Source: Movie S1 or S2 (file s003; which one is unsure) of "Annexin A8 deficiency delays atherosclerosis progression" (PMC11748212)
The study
The authors compare atherosclerosis-prone ApoE-/- mice with and without AnxA8, a calcium-dependent membrane-binding protein, and test its role in plaque development and in interactions of blood cells with the vessel wall.

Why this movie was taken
It is part of an intravital comparison of two genotypes, ApoE-/- AnxA8+/+ and ApoE-/- AnxA8-/-, after 4 weeks of high-fat diet. Mesenteric venules of anaesthetised mice were exposed and superfused with calcium ionophore A23187 (10 µM) to activate the endothelium. Circulating leukocytes and platelets were labelled with injected rhodamine 6G, shown as bright signal in greyscale. The file has no descriptive caption and the frames carry no genotype label, so the genotype shown is unsure. Single panel; the printed clock runs from 00:00.000 to 03:05.671 (read as min:s), 219 frames, about 0.85 s apart on average. No scale bar in the frames.

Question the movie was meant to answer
How do labelled leukocytes behave in the stimulated venule (passing, rolling, firmly adhering), and how many and how fast, for comparison between genotypes?

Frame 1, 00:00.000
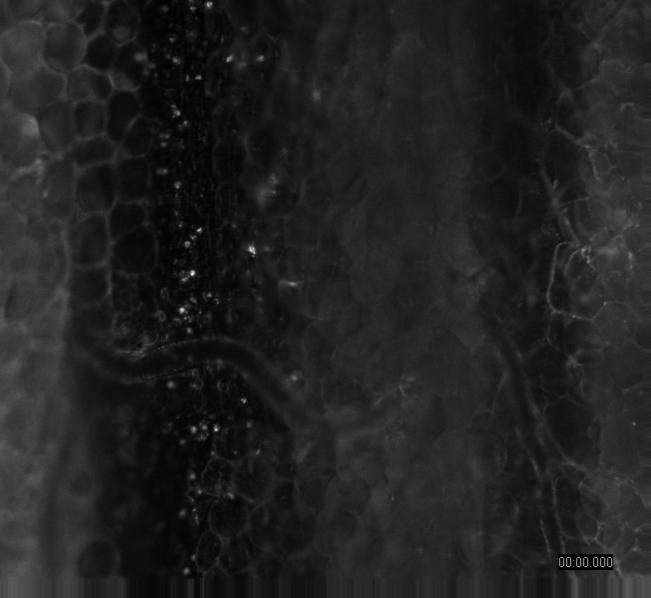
A mesenteric venule runs through fat here, its dark, blood-filled lumen flanked by adipocytes packed into polygons and crossed by a narrower vessel. Rhodamine 6G collects in mitochondria, so leukocytes and platelets shine while red cells, which lack mitochondria, stay dark; the larger spots and small rings are probably leukocytes, the finest specks perhaps platelets.

In venules generally, leukocytes travel with the blood until endothelial selectins catch them. Short-lived bonds let them roll, and activated integrins can then arrest them. The ionophore A23187 drives calcium into endothelial cells, which is known to make Weibel-Palade bodies fuse with the surface, exposing P-selectin and releasing von Willebrand factor, which can hold platelets. In cultured endothelium, AnxA8 helps deliver CD63, which keeps P-selectin at the surface. The experiment thus probes whether losing AnxA8 weakens leukocyte capture; the genotype here is unknown.

Already at clock zero the venule holds dozens of labelled cells, single and in small clusters, strung along its length. Sharp, compact spots suggest slow or stationary cells near the wall, whereas faint streaks along the vessel axis probably reflect fast flow. One frame cannot separate rolling from adhesion, nor show whether the ionophore has already acted.

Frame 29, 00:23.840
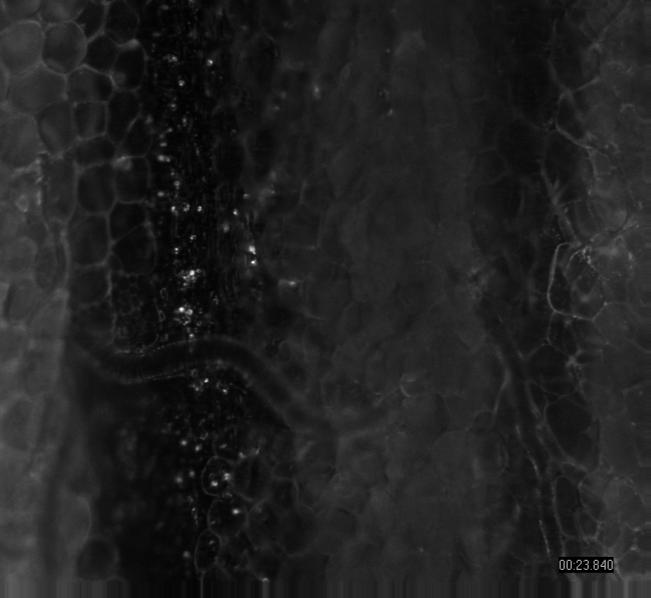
The venule wall holds two populations: a few arrested cells and many that roll. Two tight groups just beside the crossing vessel keep their places throughout these 24 s, as does a bright spot at the venule's edge, which has a close neighbour by the end. A smaller cell well beyond the crossing vessel also stays put, and another settles at the edge from about 12 s, faint at first. Blood flow would sweep away unattached cells, so these are probably leukocytes held by integrins, perhaps with platelets. The bright edge spot could instead be a cell outside the lumen. Firm adhesion usually means 30 s without movement [PMC3919751, PMC5437312], so this falls slightly short.

Most other compact cells advance step by step at about one cell diameter per second, all the same way: toward the crossing vessel on one side, away from it on the other. That fits leukocytes rolling on short-lived selectin bonds and gives the direction of flow. Soft glows among the adipocytes travel the same way at a similar pace, so they are probably leukocytes rolling on venule wall beneath the fat. Labelled cells do not clearly accumulate, so capture and departure may be roughly balanced.

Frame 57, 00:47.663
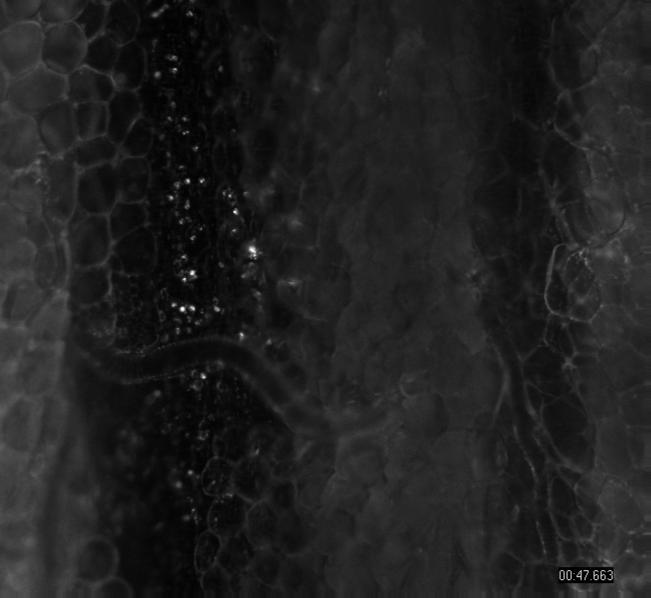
The venule wall keeps a small, firmly held set of leukocytes and gains one more while most others roll past. The two groups beside the crossing vessel have now stayed put for about 48 s, as have the bright cell at the venule's edge and the smaller cell further upstream, so they pass the usual 30 s adhesion test. The second edge cell also holds its place throughout this interval. On the upstream side of the crossing vessel, a leukocyte stops at about 25 s and is still there at the end, brighter than before. At about 23 s it is a probable arrest, the step at which integrins usually take over from selectins.

The group nearer the crossing vessel is not fixed in membership: it swells around 28–32 s, thins to a tight pair by 40 s, then gains neighbours again. Loosely bound cells probably slow or pile up against an anchored core, held by selectins or by cell-to-cell contacts, then detach. Elsewhere compact cells keep rolling the same way, and their numbers fluctuate without a clear rise. Arrest thus grows by single cells at most, with no sign of a sudden ionophore-driven wave.

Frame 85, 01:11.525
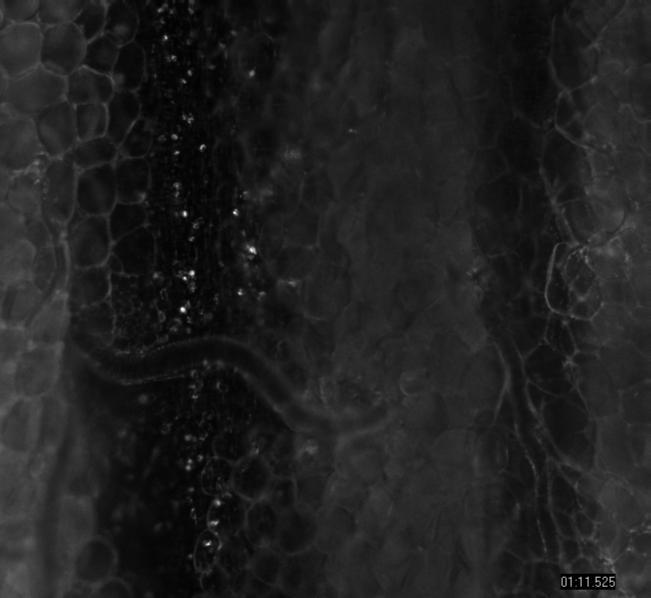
The venule wall both releases and captures leukocytes over this interval, so firm adhesion is turning over rather than frozen. The cell that stopped on the upstream side of the crossing vessel at about 25 s stays until about 65 s, roughly 40 s, then edges forward and is gone by about 71 s. A cell further upstream, in place since the start, lets go at about 68 s and rolls off. Both had passed the 30 s test, so arrest here is reversible; integrin bonds probably weakened without enough activation to keep them.

As these leave, a bright leukocyte rolls past the second group from about 64 s, slows, and comes to rest further downstream at about 71 s: one capture seen as it happens. The group nearer the crossing vessel sheds its loose members by 55 s and is one bright cell from about 60 s, which supports an anchored cell with weakly bound neighbours. The other group keeps its main cells, both edge cells stay put, and a row of cells along the venule's edge at 52 s clears within seconds. Losses and gains are too few to show that stimulation has shifted rolling toward adhesion.

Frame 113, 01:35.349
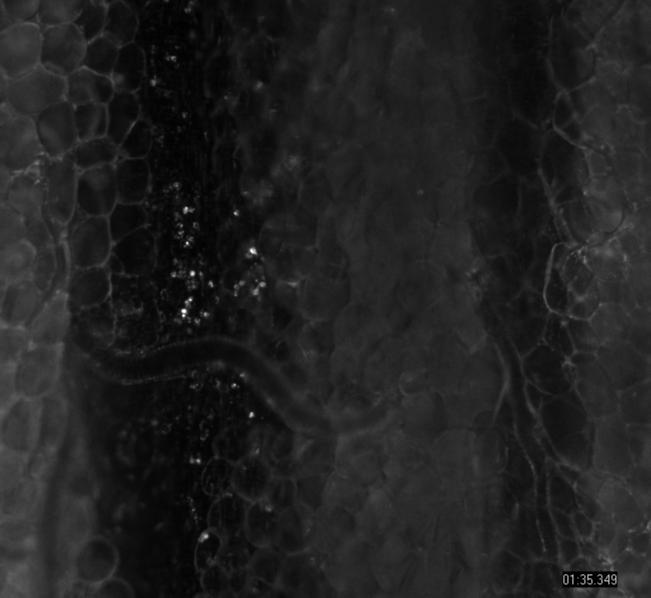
The venule wall is now gaining held leukocytes around its anchored ones, reversing the shedding of the last interval. Beside the lone bright cell near the crossing vessel, a leukocyte rolls out from beneath that vessel, stops at about 76 s and keeps its place to the end; more cells join from about 84 s, making a compact cluster by 95 s. The other group keeps its core. Further along the venule, the leukocyte that rolled in at about 71 s stays where it stopped and has a string of neighbours by the end, so it is a third likely arrest, though followed for just under 30 s. Both edge cells hold.

Arrested cells probably seed capture by slowing flow locally and offering selectin ligands to passing leukocytes; locally high P-selectin or bound platelets could also explain it. The gain is patchy: moving cells still roll past, and fewer show beyond the crossing vessel at the end. The last cluster collapsed within seconds, so only persistence will show firm adhesion.

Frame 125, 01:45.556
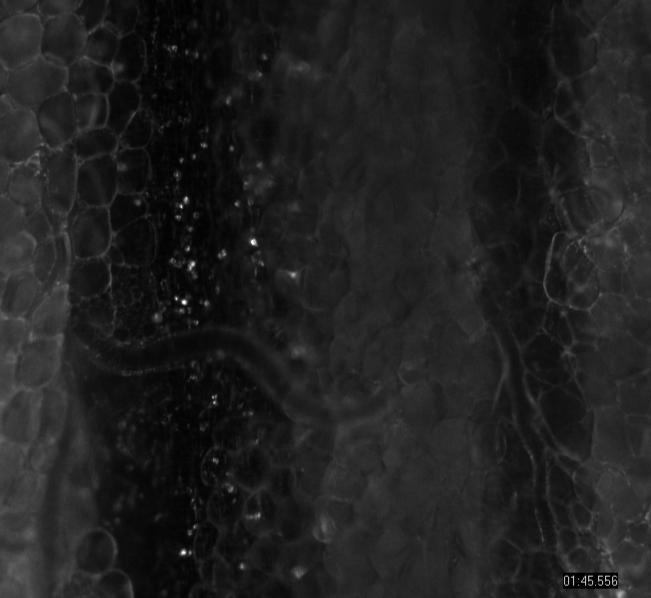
The venule wall separates rolling from firm adhesion more clearly now. From about 99 s, what appears to be one leukocyte pair beside the crossing vessel, seen as a single spot in one frame, moves away from that vessel in even steps, a little over one cell diameter per second, between the central groups and the venule's edge. Steady, slow travel of compact cells suggests rolling on selectin bonds that form ahead as others break behind, and its direction matches the other rollers.

The group nearest the crossing vessel loosens again within about 3 s, leaving its dominant bright cell and, a few cell diameters to the side, the dimmer neighbour that stopped at about 76 s. That neighbour has now held for about 30 s, so it counts as a firm arrest beside an older one, while the cells that gathered later were only delayed. Cells bunched along the edge also disperse by about 99 s while both edge cells hold. The third arrest, further along, has now lasted over 30 s, and a slow cell draws up beside it. Most captured neighbours thus remain transient around a slowly growing core, with no general shift to firm adhesion.

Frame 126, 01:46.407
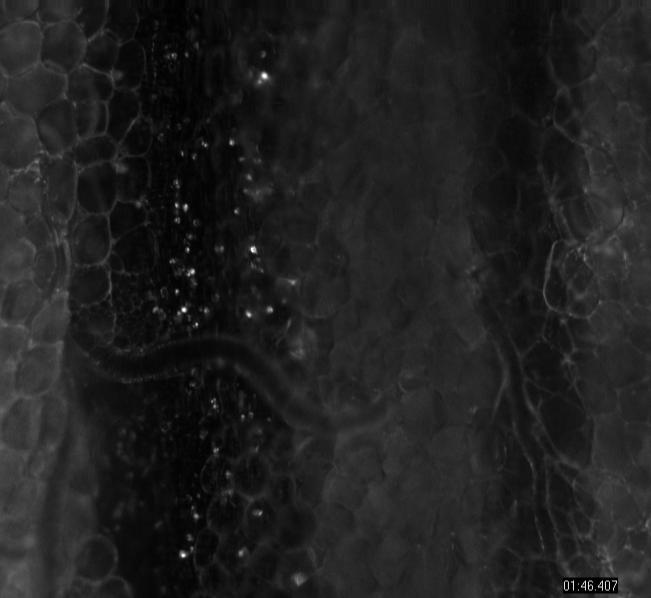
The venule wall keeps its firmly bound leukocytes while several neighbours appear to roll downstream together, so even one 0.85 s step helps separate the two states. The whole tissue shifts slightly, probably with breathing or gut movement, and the dominant cell beside the crossing vessel and the bright edge cell shift with it, as wall-anchored cells should. The creeping pair, measured against that tissue, advances a further one to two cell diameters away from the crossing vessel. A few cells further along appear to do the same at similar pace, supporting rolling on selectin bonds and the flow direction inferred earlier.

Two compact cells also appear near the venule's edge beside the crossing vessel, and a very bright one at the edge far upstream or downstream of the groups would be premature to call captured: each is new in this single frame, and could be a leukocyte arriving at the wall or passing through an adjacent fat capillary. Since the rollers move away from the crossing vessel, that very bright cell most likely lies downstream. No new firm adhesion can be claimed yet.

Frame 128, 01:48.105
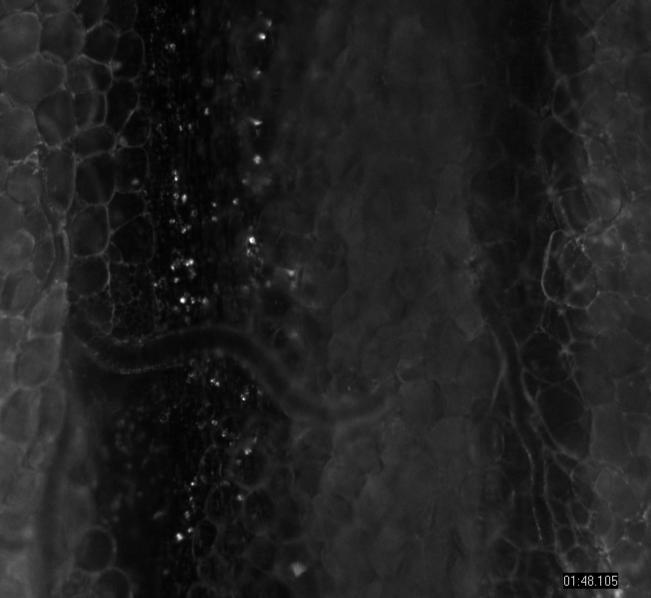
The venule wall holds its anchored leukocytes while others roll past them at different speeds. The tissue barely shifts during the first step, so this is a clean test: the dominant cell beside the crossing vessel and its arrested neighbour, the second group's core, the third arrest and the edge cells all stay put. Meanwhile the pair, which had covered a little over one diameter per second, now moves roughly two cell diameters per 0.85 s away from the crossing vessel. It has therefore sped up about twofold since leaving that vessel, and its cells end further apart along the flow. Its selectin bonds are probably fewer or shorter-lived on this stretch, or local flow is stronger. Further downstream, a loose set of about four cells shifts the same way. Two cells beside the third arrest advance more slowly, so bonding or flow also differs between cells.

The two compact cells that appeared near the crossing vessel are already gone, so they were passing, not captured. The very bright downstream cell also left its place; a spot ahead of it would fit rolling, but its identity is uncertain. New bright cells at that edge remain unproven arrests.

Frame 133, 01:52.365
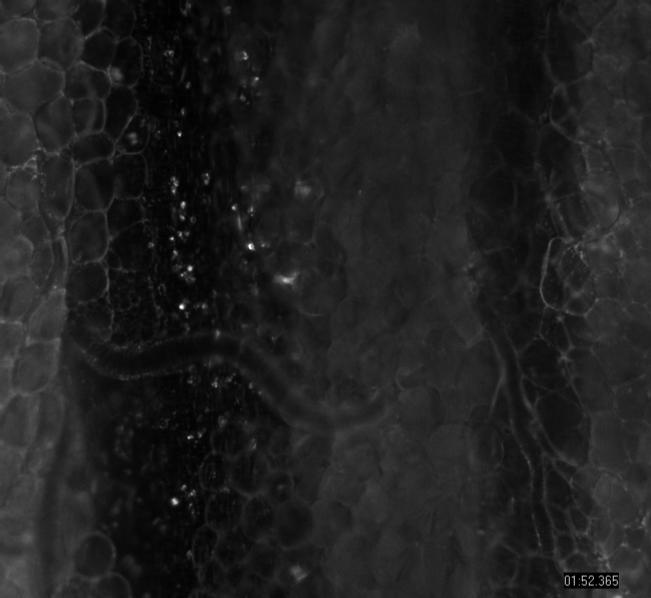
The venule wall keeps both states apart again: anchored leukocytes hold while others roll past, and the clearest roller is now upstream of the crossing vessel. There a bright cell creeps toward that vessel in nearly equal steps, about one to one and a half cell diameters per 0.85 s after allowing for tissue drift. Its steady approach supports the inferred flow direction and fits selectin bonds forming ahead as others break behind. It moves about half as fast as the pair did at its quickest, so rolling speeds clearly vary, probably with bonding or local flow.

The dominant cell and its arrested neighbour, the second group's core, the third arrest and the bright edge cell stay put. A bright neighbour flanks that edge cell for about one frame, then goes, another transient contact. The second edge cell also keeps its exact place as other labelled cells flash past, so one arrested leukocyte, now held for well over a minute, explains it best. No new firm arrest is evident.

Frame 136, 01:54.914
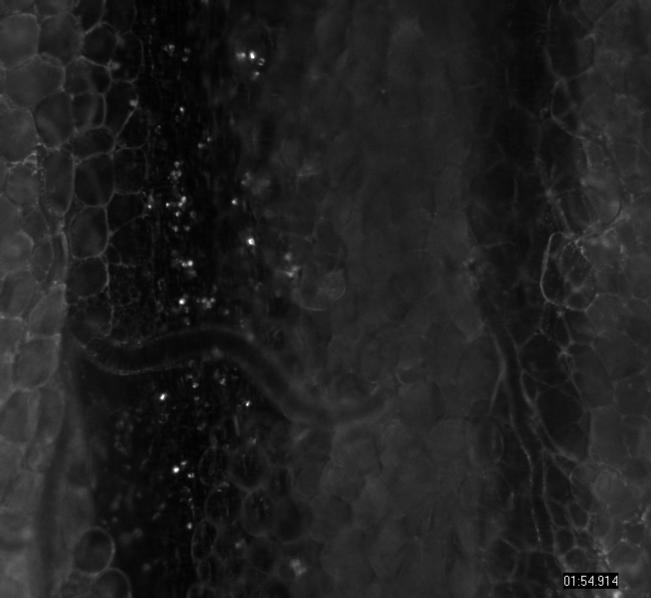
The venule wall now shows that a rolling leukocyte's speed is not fixed. Downstream of the crossing vessel, what appears to be one close pair, probably the one followed earlier, speeds up again, advancing about one cell diameter, then nearly two, then two to three per 0.85 s step after allowing for tissue drift. Its selectin bonds probably become sparser or break faster there, though stronger local flow could also explain it. The bright upstream cell, in contrast, keeps a fairly steady pace of just over one diameter per step, and small cells between the second group and the third arrest move the same way. Nearer the crossing vessel, a second bright cell appears upstream in the last frame.

Two newcomers emerge from beneath the crossing vessel, close up on the leukocyte held since about 76 s beside the dominant cell and slow, forming a small cluster. Contact with the arrested cell or extra ligand could brake them, but earlier clusters here dispersed. The dominant cell, second group's core, third arrest and both edge cells hold. Another brief neighbour of the bright edge cell leaves, and a bright cell far downstream moves on, so no new firm arrest is evident.

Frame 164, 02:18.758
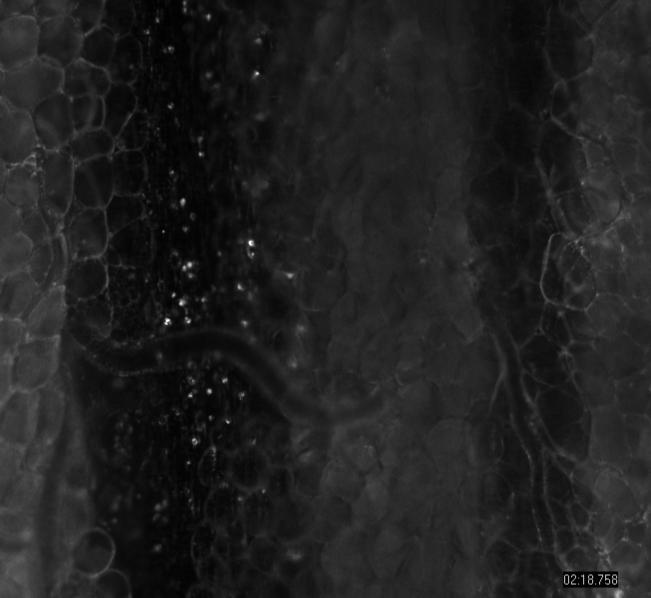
The venule wall exchanges one anchor for short-lived visitors. The second edge cell, arrested for over a minute and a half, lets go at about 118 s and is carried off, so even long adhesion here is reversible. The dominant cell, the second group's core and the bright edge cell hold throughout, about 139 s in all. The third arrest and the dominant cell's neighbour keep their places too, and another leukocyte far downstream along the edge, in place since about 87 s, has now passed the 30 s test.

The bright cell that appeared upstream at about 115 s rolls to the crossing vessel within about 4 s and stops there. It then shows as a dimmer spot at that vessel's margin to the end, a delay of about 20 s. The first bright roller follows, advancing slowly until about 127 s, then faster, passing beneath the vessel and slowing beside the dominant cell. Its selectin bonding probably varies along the wall, and both cells brake where others have gathered. Near the bright edge cell, a pair approaches from upstream and similar cells later lie downstream, so contact need not cause capture. The newest arrivals are not yet firm arrests.

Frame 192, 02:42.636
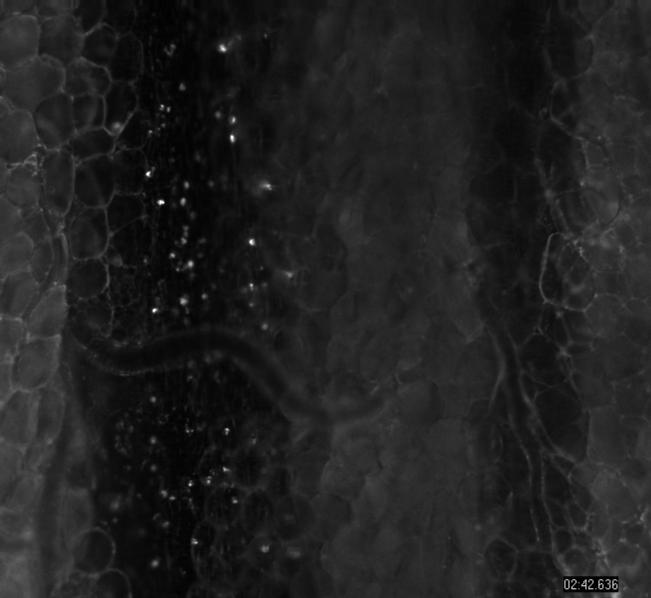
The venule wall releases recently delayed leukocytes while most anchors hold, so slowing beside an arrested cell again does not become firm adhesion. The bright newcomer by the dominant cell creeps along at a fraction of its former speed until about 148 s. Meanwhile the cell delayed at the crossing vessel emerges from beneath it at about 143 s and catches up, and the two roll away together from about 149 s. The follower overtakes at about 155 s and draws ahead, covering nearly two cell diameters per second against a little over one for its companion, which also pauses for a second or two. As both are on nearly the same stretch of wall, differences in each cell's selectin ligands or bonding probably matter, though slightly different flow lanes could contribute.

Far downstream along the edge, the leukocyte held since about 87 s lets go at about 153 s, after some 65 s of arrest. The dominant cell, the second group's core and the bright edge cell have now held for about 163 s, and the third arrest for about 90 s. The edge cell's close neighbour is gone by 151 s, and the crowd near the crossing vessel thins by the end. Lasting adhesion is therefore being lost about as readily as it is gained.

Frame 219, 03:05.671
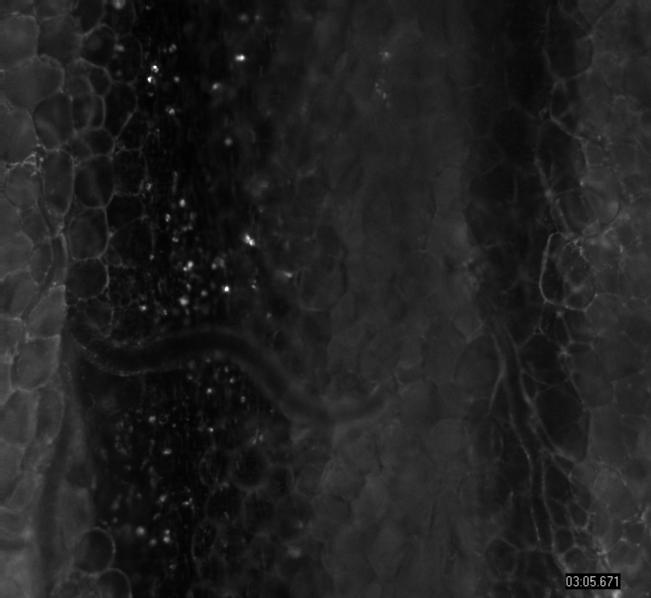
The venule wall ends the movie as it began, with a few arrested leukocytes amid a changing population of rollers, though some of the anchors are now different cells. The pair released earlier keeps rolling downstream: after an initial quicker stretch, the leading cell covers only about half a diameter per second, while the one behind moves faster and passes it at about 179 s, regaining the lead it had lost. On nearly the same strip of wall, such exchanges favour differences in the cells' own ligands or momentary bonding over flow alone.

The dominant cell, the second group's core and the bright edge cell hold for the whole 186 s, and the third arrest for about 113 s. The neighbour that stopped beside the dominant cell at about 76 s is also still attached, but has crept two to three cell diameters downstream; very slow rolling or integrin-dependent crawling, which adherent neutrophils show in other venules [PMC3603207], would fit. Visitors beside the edge cell come and go, and a bright pair remains at the end, too late to score. Leukocytes gather again between the crossing vessel and the central anchors. Rolling is thus plentiful, while firm arrest is rare and often temporary; without the genotype or pre-stimulation footage, neither AnxA8 nor the ionophore can be credited.

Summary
In this mesenteric venule, the endothelium lets many labelled leukocytes roll and holds few, and it exchanges even those. In other venules, selectins support rolling and activated integrins support arrest; A23187 is expected to raise endothelial calcium and expose P-selectin. No molecule is labelled here, so these mechanisms are inferred.

Dozens of labelled cells are already present at 00:00. Two sites beside the crossing vessel and one at the venule's edge stay occupied for the whole 03:06. Other leukocytes stop and stay for 30 s or more: one at the crossing vessel's upstream side (about 00:25–01:05), a second edge cell (about 00:12–01:58), one beyond the two groups (01:11 to the end), one beside the dominant cell (01:16 to the end, creeping slowly) and one far downstream along the edge (about 01:27–02:33). Three of these five let go again, as does a cell further upstream at about 01:08. Looser neighbours gather around anchors and disperse within seconds. Two bright rollers, delayed at the crossing vessel and beside the dominant cell, leave together at about 02:29 and overtake each other. There is no clear wave of firm adhesion or growing platelet aggregate.

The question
The movie answers partly. All trackable rollers go one way, at about one cell diameter per second, most between one third and two; compare 01:39–01:55 and 02:29–03:02. About four to seven bright leukocytes are firmly held at any time, by the usual 30 s rule [PMC3919751, PMC5437312]; compare 00:00, 00:48, 01:11, 01:46, 01:55 and 03:06, allowing for a tissue shift near 01:46. Rollers pass on either side of the bright edge cell and pause at it, so it is probably on the wall, though it could lie outside. Rolling looks slightly quicker in the second half and more cells show upstream, but focus drifts over the same period, so neither trend is secure. Faint axial streaks probably mark free-flowing cells, whose speed and number cannot be measured at 0.85 s intervals. Without a scale bar, absolute speeds are unavailable. The paper's companion movie, also without a genotype label, shows rolling with several-fold fewer distinct moving cells and no comparably bright lasting arrest, but focus and field differ. One vessel each, with no identified pre-stimulation period, shows no effect of AnxA8 or the ionophore.

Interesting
1. Arrest is reversible: leukocytes held for about 40 s to over 100 s detach and roll on, while others stop, so the number held stays roughly level. I am confident of the events, not of the cause. Integrin activation without enough chemokine to sustain it could explain them. Blocking beta-2 integrins or adding a chemokine would test this.

2. Passing leukocytes repeatedly slow and gather beside arrested ones, then usually leave. Anchors could seed secondary capture through leukocyte or platelet ligands, or mark P-selectin-rich endothelium. The clustering is moderately certain, its cause is not. Labelling platelets and P-selectin, and blocking PSGL-1, could separate these.

3. Rolling speed varies between cells on nearly the same strip of wall and within one cell's path: one pair speeds up between 01:45 and 01:48 and again by 01:55. This could mean cell-to-cell differences in ligands or patchy endothelial bonding. I am fairly sure of it. Faster imaging with subset labels and flow tracers would test it.

4. The narrower crossing vessel shows no adherent cells or rollers of its own, while the venule beneath holds many. Its wall is banded crosswise, as circular smooth muscle would be, so it is probably an arteriole, where faster flow and less P-selectin usually limit capture. Confidence is moderate, because it lies partly out of focus. Measuring its flow direction and staining smooth muscle and P-selectin would help.

